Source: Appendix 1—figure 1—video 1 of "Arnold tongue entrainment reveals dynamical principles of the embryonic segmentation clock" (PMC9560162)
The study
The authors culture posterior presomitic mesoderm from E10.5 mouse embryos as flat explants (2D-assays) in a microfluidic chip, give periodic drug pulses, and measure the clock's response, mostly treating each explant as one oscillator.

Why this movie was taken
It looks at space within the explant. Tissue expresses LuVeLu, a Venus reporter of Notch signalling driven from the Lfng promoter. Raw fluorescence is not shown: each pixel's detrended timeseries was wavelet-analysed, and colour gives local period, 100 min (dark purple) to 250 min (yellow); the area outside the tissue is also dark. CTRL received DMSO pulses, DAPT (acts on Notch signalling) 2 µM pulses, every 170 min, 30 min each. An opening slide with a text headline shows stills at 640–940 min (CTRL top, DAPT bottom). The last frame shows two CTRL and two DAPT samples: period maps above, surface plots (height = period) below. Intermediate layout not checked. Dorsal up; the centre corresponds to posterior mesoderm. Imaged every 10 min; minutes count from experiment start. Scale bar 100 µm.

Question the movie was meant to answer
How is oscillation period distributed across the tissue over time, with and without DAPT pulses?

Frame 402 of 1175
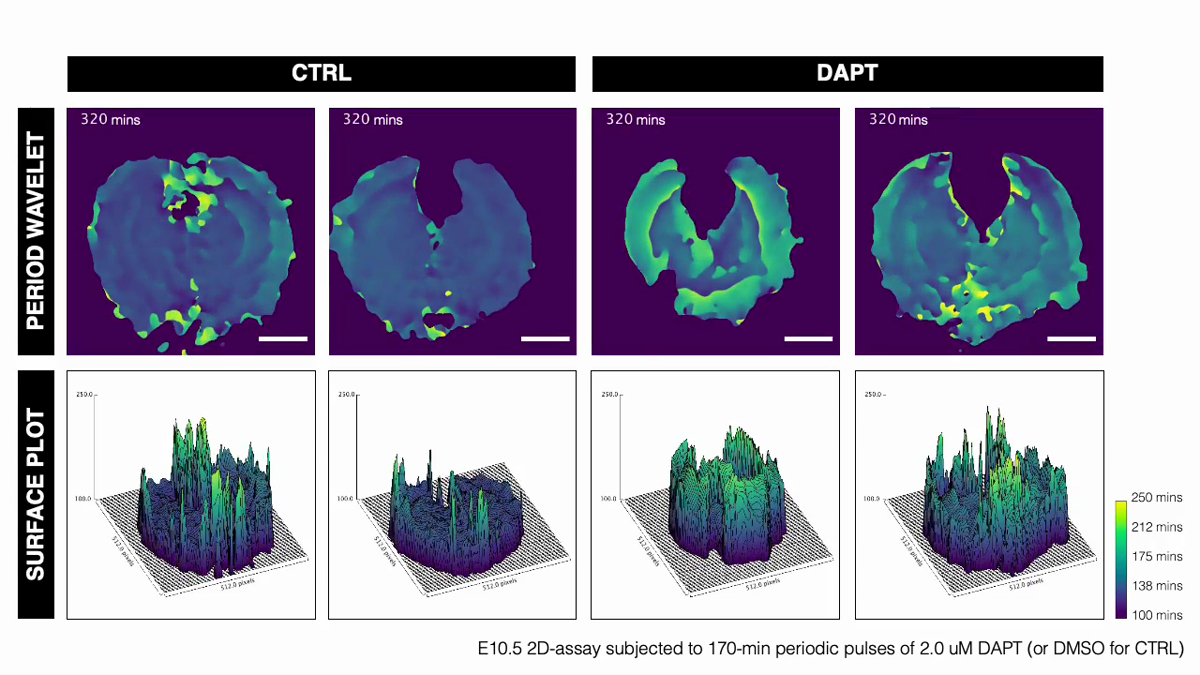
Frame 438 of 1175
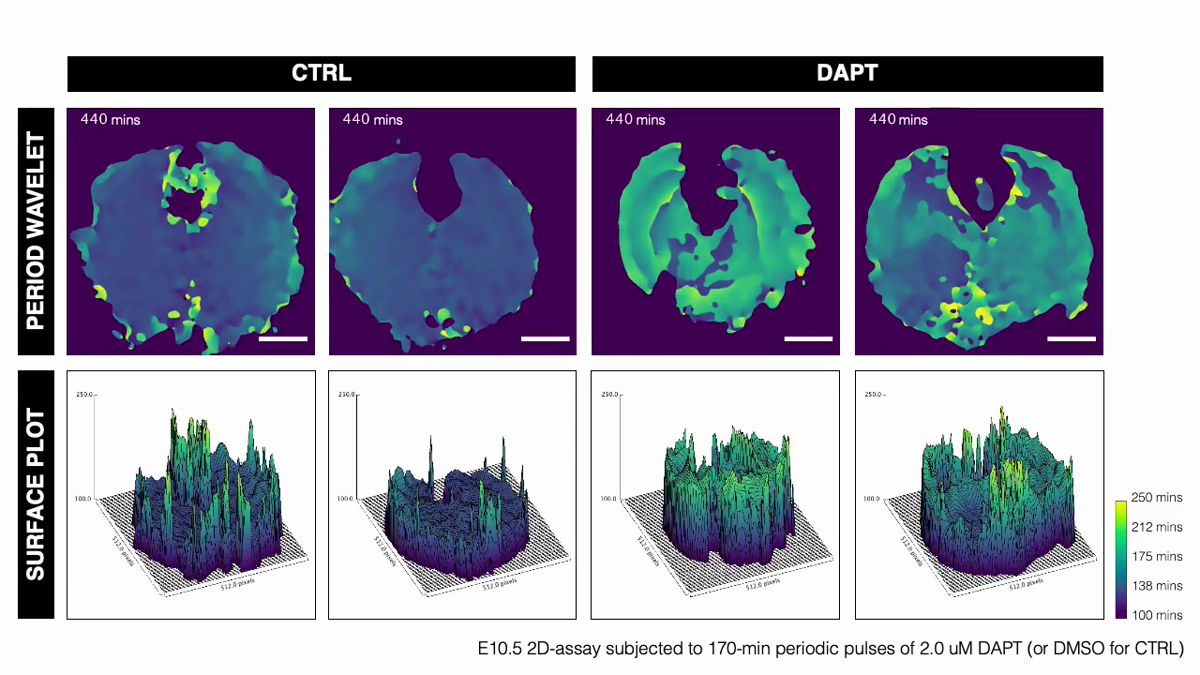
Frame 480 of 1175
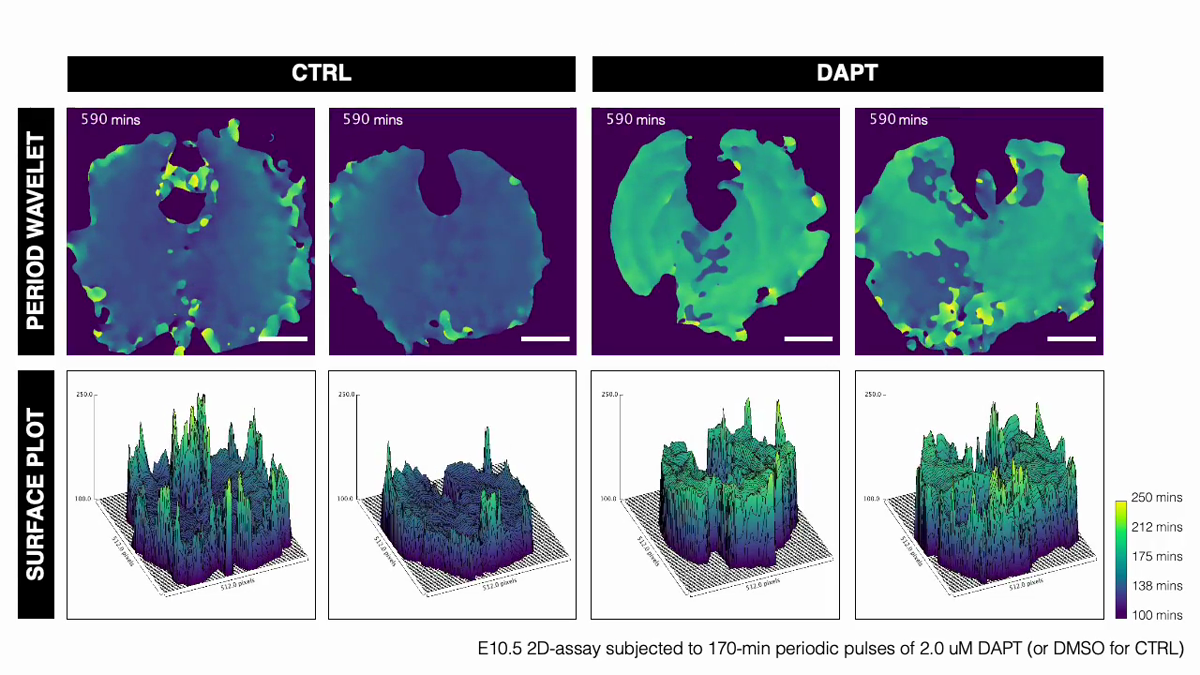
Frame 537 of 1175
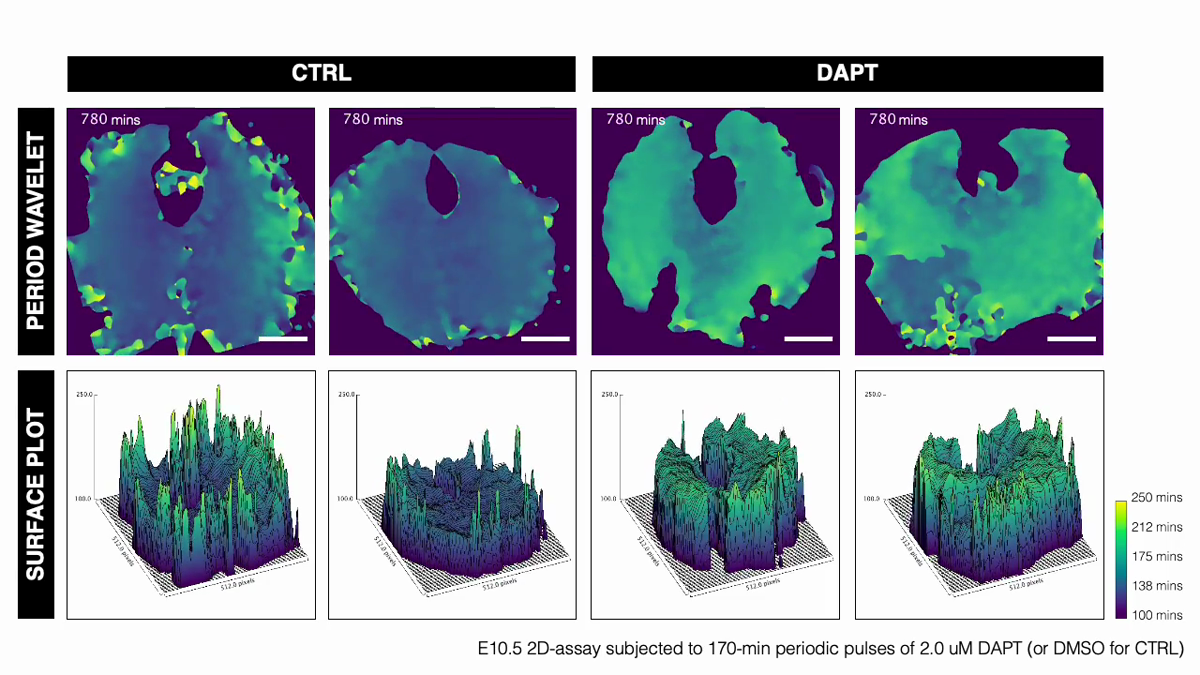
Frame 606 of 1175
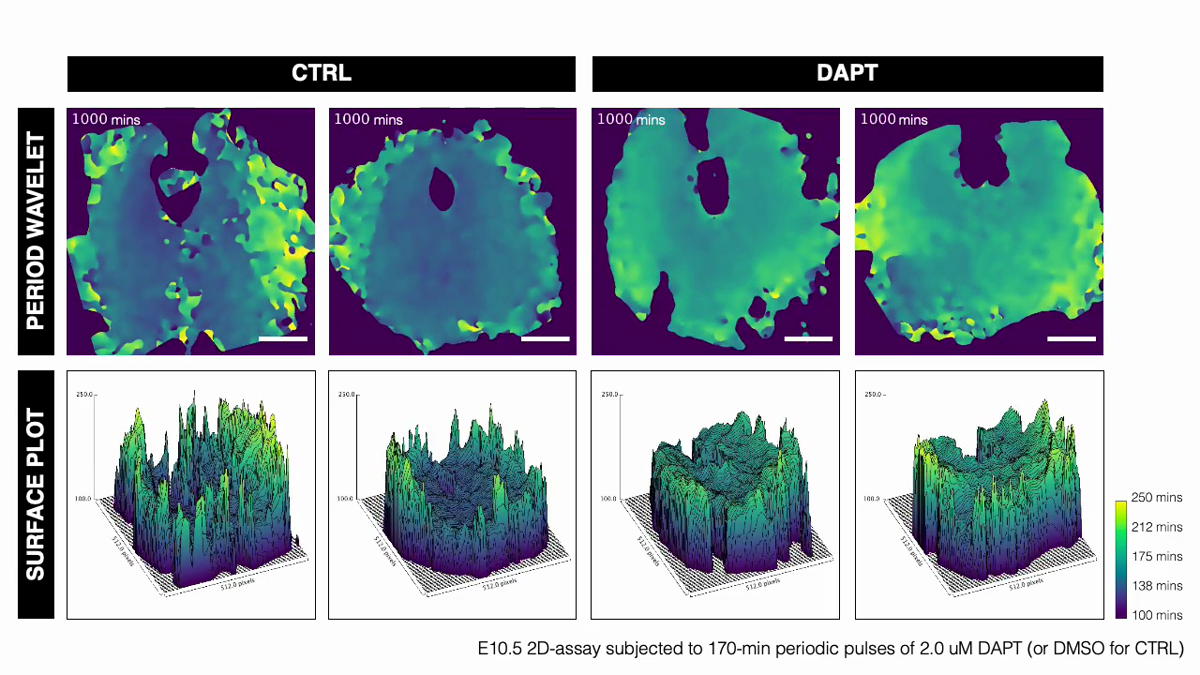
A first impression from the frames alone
Fast islands and the slower tissue between them converge from both sides to an intermediate period. Seen: islands near 130-150 min persist within 175-195 min tissue until about 650 min, then slow to about 160 min by 780 min, while the tissue between them drops from about 190 to about 170 min. Simple one-way capture by the pulses would change only the islands. Inference: neighbours may pull each other to a compromise through Notch coupling, even though the pulses periodically weaken that coupling. Known work on mixed presomitic cells settling on an average frequency makes this plausible. Wavelet smoothing of two merging rhythms could look similar.

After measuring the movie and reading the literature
Two-sided period convergence needs no neighbour compromise
In 2 of 4 drug-pulsed mouse explants, small fast patches slow down while the tissue right beside them speeds up until the two match; models of clocks that ignore one another can give a similar picture, but whether neighbours really influence each other here was not tested.

What could not be tested comes first. No raw signal was available for this explant, no coupled model was run, and no dissociated cells were imaged, so coupling is neither shown nor excluded.

The observation holds. In the smaller DAPT explant, islands at 129 min slow to 171 by 960 min, while tissue directly beside them falls from 195 to about 172-174. It is local: most of the explant stays well above the 170-min pulse, with a median of 185 even at 1140 min. Of four DAPT explants with period maps, two show it, this one and the 130-min explant of video 5 (115 to 134 against 151 to 135). In the second main-movie explant only the islands move, and in video 3 both sides drift up. None of four controls shows it; two of those may be one explant.

The inference does not follow. It assumes that capture by the pulses would change only the islands. A clock being captured may be advanced or delayed, so its apparent period can lie below or above the pulse period. Fig 3B shows separate explants approaching 170 min from both sides (read by eye). Uncoupled simulated cells do so in 3 of 4 phase-response settings and 6 of 8 fully printed pulsed settings of a second model, and stay flat unpulsed. This meets the first reader's refutation condition in kind. The match is incomplete: most simulated splits fade by 400-500 min, whereas the real ones peak at 480-560, and the models do not reach 129 min.

The sharp borders come partly from the analysis, which blurs and then keeps the strongest wavelet period. I rebuilt it for videos 3 and 5 (r 0.86-0.98). In video 5 two spectral peaks coexist across a border and the larger switches; two-peaked pixels fall from 66% of islands at 440 min to 2% at 720. A lone 170-min rhythm with an imposed near half-turn slip reads about 145 or 200, then converges. In that one explant island and ring were about 2 rad apart and later aligned, but the signal there is 4-5 times weaker than the bulk, so noise may contribute.

For coupling: the nearest ring changes first, and mixed cells are known to average (PMC4752819). Against: the slow ring near 195 min is not a native rhythm, since controls read near 137; later work found winner-takes-it-all (PMC11388350).

Verdict: probably a local, wavelet-sharpened view of entrainment transients, at about 0.55; compromise between neighbours is unnecessary and unproven.

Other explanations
(a) Mutual Notch coupling to a compromise: about 0.2 as main cause. For: in d1 and video 5 the nearest ring changes first and farther tissue later; mixed cells reach an arithmetic average (PMC4752819). Against: control tissue reads about 136-138 min, so a 195-min ring is not a native rhythm; uncoupled models can converge too; in d2 the ring does not move; a later study found winner-takes-it-all (PMC11388350). End values do not decide: video 5 ends at 134-135, near the pulse (130), the midpoint (133) and native rhythm (134-138); d1 ends at 171-174, nearer the pulse (170) than the midpoint (162).
(b) Ridge choice on weak, noisy signal: about 0.15. For: video 5 island and ring amplitude at 480 min is 4-5 times below bulk; pure noise gives two classes near 117 and 190; the phase difference in (5) is measured in the same weak signal. Against: noise does not converge with time and islands persist for hours.
(c) Two unchanging rhythms mixed by blur: a constant 135+195 mix stays split at 137/197, so unlikely.
(d) Tissue movement past fixed masks, plus selection of low and high pixels: contributes; about 0.1 with other causes. It does not readily explain the loss of two modes in the whole box.
The statement that one-way capture would change only the islands is not safe: capture by advance or delay can give periods on either side.

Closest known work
Nearest: PMC9560162 (source, opened in parts): same assay; Fig 3B plots two-sided convergence to near the pulse period between separate explants. New here: it is seen within one tissue, between adjacent patches, in 2 of 4 DAPT explants.
PMC4752819 (opened, passages): mixed mouse PSM cells; fast posterior slow down and slow anterior speed up to the arithmetic mean, Notch-dependent. Same two-sided sign; differs in having no pulses and measured input periods, whereas the slow ring here arises under the drug.
PMC11388350 (opened, passages): mixed ensembles of similar period, winner-takes-it-all; notes likeness to the asymmetric DAPT response; no pulses, no spatial period map.
Three searches returned no report of within-tissue fast islands under entrainment; this is a limited search.

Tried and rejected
Matching Fig 2 video 1 to d1 for raw data: mask correlation at best 0.50, no better than for other explants, inconclusive. Detrending cut-offs 200 and 300 min agree less well with published maps than 250 in correlation. A combined validation script returned nothing and was rerun smaller. Constant two-rhythm mixing rejected. A symmetric amplitude null gave mostly the slow branch near 205. One of 4 PRC settings at 170 min and 2 weak-pulse Poincare settings failed to converge two-sidedly; 2 PRC settings at 130 min did not do so clearly. Averaged raw traces of island and ring in video 5 were too noisy for peak intervals.

